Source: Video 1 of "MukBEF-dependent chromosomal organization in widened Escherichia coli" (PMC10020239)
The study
The authors widen living E. coli with low doses of A22, a drug that blocks MreB polymerization, so that the chromosome has more room and can be resolved by fluorescence. A temperature-sensitive dnaC allele lets them stop and restart replication. They test the roles of the SMC complex MukBEF and of MatP, a protein that binds matS sites near the replication terminus.

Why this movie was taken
It follows chromosomes over time in cells with matP deleted. The file has no descriptive caption; the genotype comes from where the text cites the movie. By the paper's colour scheme, red is the replication origin (ori1) and cyan the terminus (ter3), both fluorescent repressor-operator spots; grey is presumably DNA (the stain or tag is not stated for the movie). Single panel, wide-field imaging, cell outlines not drawn. Six frames; the printed clock runs from 0 to 100, unit not printed, probably minutes. Scale bar 2 µm.

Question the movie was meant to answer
How do the chromosomes and their origin and terminus spots change in shape, number and position over time without MatP?

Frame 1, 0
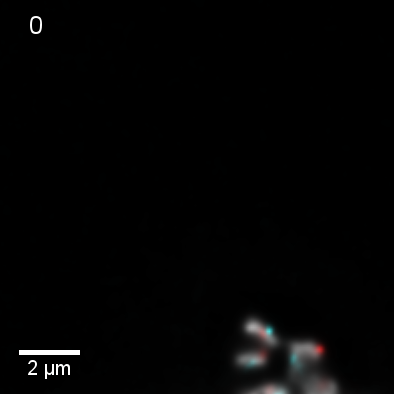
Each of these E. coli cells carries a 4.6-Mb circular chromosome folded into a nucleoid. Replication starts at the origin and runs along both arms to the terminus, while sister DNA separates behind the forks. From other work, MukBEF extrudes loops and compacts the arms. MatP binds matS sites around the terminus, displaces MukBEF there, and helps keep sister termini paired at the division site, partly through ZapB (PMC7163298, PMC7394560). Without MatP, MukBEF can act on the terminus too, so its folding, position and time of separation may all change; the movie tests this as the chromosomes evolve.

At the start, the few nucleoids fully in view are small, mostly about 1 to 1.5 µm long, and the clearest show one ori1 and one ter3 focus each. That fits a single chromosome per nucleoid, though sister loci still lying together would look the same. The loci have no shared arrangement: one bent nucleoid holds ori1 at one tip and ter3 just past its bend, about 0.9 µm away, whereas its neighbour, a dense lobe with a thinner tail, has ori1 mid-length and ter3 beside it on the flank. DNA density is therefore uneven along the nucleoid. Whether replication is under way, or was paused through dnaC, cannot be told from this frame.

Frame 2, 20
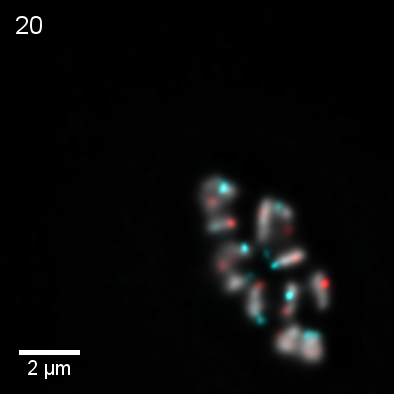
One chromosome now shows a second origin focus. More of the colony has come into view, so the larger nucleoid count is not replication or division, but its outer edge keeps the same layout and can be matched with clock 0. There the bent nucleoid, which showed a single ori1 at its tip, has become an arch with an ori1 in or near each limb, about 1 µm apart. That fits sister origins lying apart, although focus or two touching nucleoids could mislead. One ter3 lies at the thin bend and another about 0.5 µm from the arch's foot; if that spot is the arch's, its termini are copied and apart.

About half of the ten or so nucleoids still show one ori1 and one ter3. Several are stretched with the loci well apart: one rod has ori1 at one tip and ter3 just past the other, and another has ter3 protruding from its end with ori1 inside the far half. The terminus there may sit on a thin DNA stretch or at a cell pole; without outlines I cannot choose. A neighbour holds ter3 on its dense DNA, so losing MatP does not impose one layout. A crescent has one broad ori1 signal and a ter3 near its upper end, with a fainter ter3 near the other that could be its own or its neighbour's.

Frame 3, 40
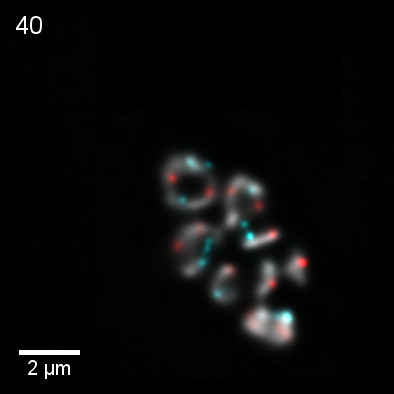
Several chromosomes have opened into thin arcs over this interval, and because the colony keeps its arrangement while drifting, most can be matched. The two separate nucleoids at its outer end are now a nearly closed ring about 1.7 µm across, with ori1 foci on opposite sides and ter3 in the arcs between: one spot in one arc and two about 0.6 µm apart in the other. Sister chromosomes sharing one widened cell could give this, as could two crescents that merely touch. In circular MukBEF cores of other matP mutants, ori1 and ter3 lie opposite each other on each chromosome (PMC7163298), so two such chromosomes end to end would alternate like this.

Beside it, the crescent's broad ori1 signal has resolved into two foci about 0.9 µm apart, and ter3 signal strings across its DNA-poor opening. That fits copied termini, probably on extended DNA, without MatP to hold them together.

The arch keeps its two ori1 foci and the ter3 at its bend, and a separate ter3 still lies about 0.5 µm from its foot, so whether its termini are copied stays open. The rod whose ter3 protruded now holds that ter3 against the flank of its dense end, so terminus and bulk DNA can approach and part. One small nucleoid lost its bright ter3 while its ori1 stayed clear; it may be out of focus, so focus counts remain minimum estimates.

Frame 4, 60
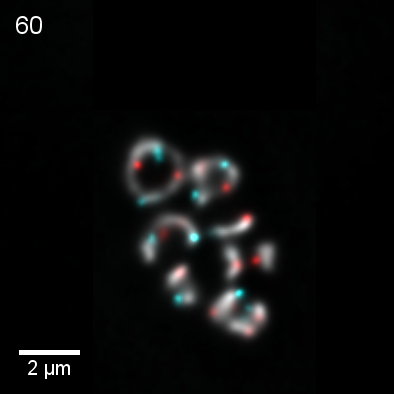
Sister termini now look separated in the crescent: it has opened into a longer arc, and the string of ter3 signal that crossed its gap is replaced by one ter3 focus in each limb, about 1.5 µm apart. Both ori1 foci lie between them, one faint and only about 0.65 µm from the other, so the origins are closer than before while the termini lie apart. Termini copied without MatP to hold them would give this, although a focus shift could also alter the string.

The ring grows to about 2 µm across and keeps its ori1 foci opposite each other, probably as the cell widens; in one of its arcs the ter3 signal is drawn out toward the ring's centre. The arch now has a ter3 at its foot, probably the spot that lay just beyond it at 20 and 40, which favours two separated termini there. The former rod has a thin curved tail with faint ter3 in it, about 1.1 µm from ori1.

The comma-shaped nucleoid has become two lobes, one with ori1 and one with ter3, so it is probably one chromosome with thin connecting DNA rather than separated sisters. The largest mass opens around a DNA-poor centre into three dense lobes, with at least three ori1 and two or three ter3 foci, fitting several partly or fully copied chromosomes, though sharper focus may contribute.

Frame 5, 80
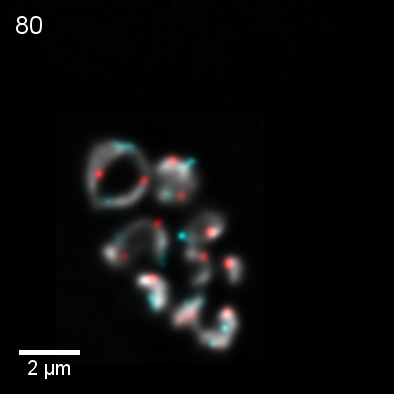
Sister origins move apart at two places. In the crescent the two ori1 foci go from about 0.65 to 1.6 µm apart, and each limb now has an ori1 and a faint ter3, joined by thin DNA across the top. This fits two copied chromosomes segregating, with no sign of their termini being held together. The faintness of both ter3 spots is probably a focus effect.

The largest mass parts into a rod and a hook with only faint DNA between them, so its chromosomes may be separating. In the hook, two ori1 foci that were about 0.6 µm apart are now about 1.2 µm apart, one of them faint, while the rod's ori1 signal is drawn out as if two foci were just unresolved. Each body shows two ter3 spots, so its terminus may already be copied.

The arch keeps a weaker ter3 at its foot. Its DNA fills in, but ori1 and ter3 still alternate around it, as in the large ring. The ring barely grows, while the ter3 signal that was drawn out in one arc becomes a streak along it, either extended terminus DNA or two copies too close to resolve.

The comma's lobes rejoin as one dense bent rod, supporting a single chromosome whose folding fluctuates. The nucleoid with the thin tail curls into a hook of its own, its ter3 bright again and outside the dense DNA.

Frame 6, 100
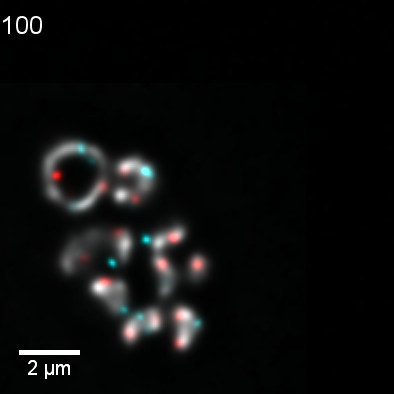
The largest mass has resolved into two separate chromosome bodies, and each now carries ori1 near both ends, about 0.9 to 1 µm apart. In the former rod, the drawn-out ori1 signal at clock 80 has split into two foci with two ter3 spots between; the former hook has one ter3 on its flank. The DNA between the bodies has dropped to a deep gap. Because several origins were already visible before the bodies parted, the origins were probably copied first and are only now fully spread. Each body may be a replicating chromosome or a closely packed pair. Sister separation therefore probably proceeds without MatP.

The hooked nucleoid beside the arch uncurls into two lobes while its ter3 stays about 0.9 µm from ori1, just beyond the dense DNA. The comma loosens again into a dense ori1 head and a diffuse body ending in ter3, so folding fluctuates while its loci stay at opposite ends.

The ring keeps its size and alternating loci; its ter3 streak is now a bright focus with a weaker one about 0.5 µm along, much like the two spots there at 40, which favours two terminus copies over a passing extension. The arch opens into a C and its foot loses ter3, leaving one bright focus, so its termini have either come together or one is out of focus. The crescent also shows only one bright ter3, beside one limb, with its origins still about 1.4 µm apart; its second ter3 may be defocused.

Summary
E. coli copies its circular chromosome from ori1 toward ter3 while sister DNA separates. In other work, MukBEF compacts the arms, and MatP excludes it from the terminus and helps keep sister termini paired until division (PMC7163298, PMC7394560). Here chromosomes lacking MatP refolded repeatedly while some sister loci moved apart. At clocks 0–20 most nucleoids were compact, in varied layouts, and one bent nucleoid became an arch with a second ori1. By 40 some had opened into arcs, and two neighbouring nucleoids formed a ring about 1.7 µm across with alternating ori1 and ter3; it reached about 2 µm by 60 and kept that order to 100. The crescent showed two ori1 foci at 40, ter3 in separate limbs at 60, and origins moving from 0.65 to about 1.6 µm apart by 80. The comma loosened, condensed and loosened again between 60 and 100. The largest mass opened at 60, parted at 80 and formed two bodies by 100, each with ori1 near both ends. Across the colony, visible ori1 foci rose only from about 12 to 14 between 20 and 100, and ter3 began and ended near ten, so the movie shows mostly rearrangement and separation, with little visible gain in copies. No cell division could be seen, because outlines are absent.

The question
The movie answers partly. Without MatP, chromosomes change between rods, arcs, lobes and a ring. Sister origins end up far apart, most clearly in the crescent (60–80) and the largest mass (60–100). Sister termini can lie apart, as in the crescent at 60, but ter3 counts rise and fall, notably in the arch (60–100), and two nucleoids show an ori1 without a clear ter3 for long periods, so when termini separate remains open. ter3 sometimes sits at a nucleoid end or beyond the dense DNA (20, 60–100), though not always. Focus changes, drift, missing outlines and 20-unit gaps limit counting. Without a matP+ comparison, no behaviour here can be assigned to losing MatP.

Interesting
1. The ring keeps ori1 and ter3 alternating from 40 to 100. Two complete sister chromosomes end to end around one widened cell could give this, and fits the opposite ori1 and ter3 on circular MukBEF cores in other matP mutants (PMC7163298). The ring itself is clear, but the explanation is uncertain. A membrane stain, 3D imaging and left- and right-arm markers would test it.

2. ter3 lies just outside the dense DNA of one nucleoid, the rod that later curls, at 20, 80 and 100, about 0.8 to 0.9 µm from ori1, but lies against it at 40. In earlier widened matP mutants, average DNA density was uniform and the thin terminal string was lost (PMC6522522), so a steadily thin terminus would be unexpected; a passing local gap or an anchored terminus may explain it. I am moderately sure of the position and unsure of the cause. Comparing matP+, mukB and double mutants with a brighter DNA label would help.

3. One arc of the ring holds two ter3 spots at 40, a drawn-out signal at 60, a streak at 80 and a focus with a fainter spot beside it at 100. Two sister termini staying close would explain all four, but extended DNA or movement during exposure fit too. Confidence is low. Imaging every few seconds, with replication stopped through dnaC after ongoing rounds finish, could separate these.

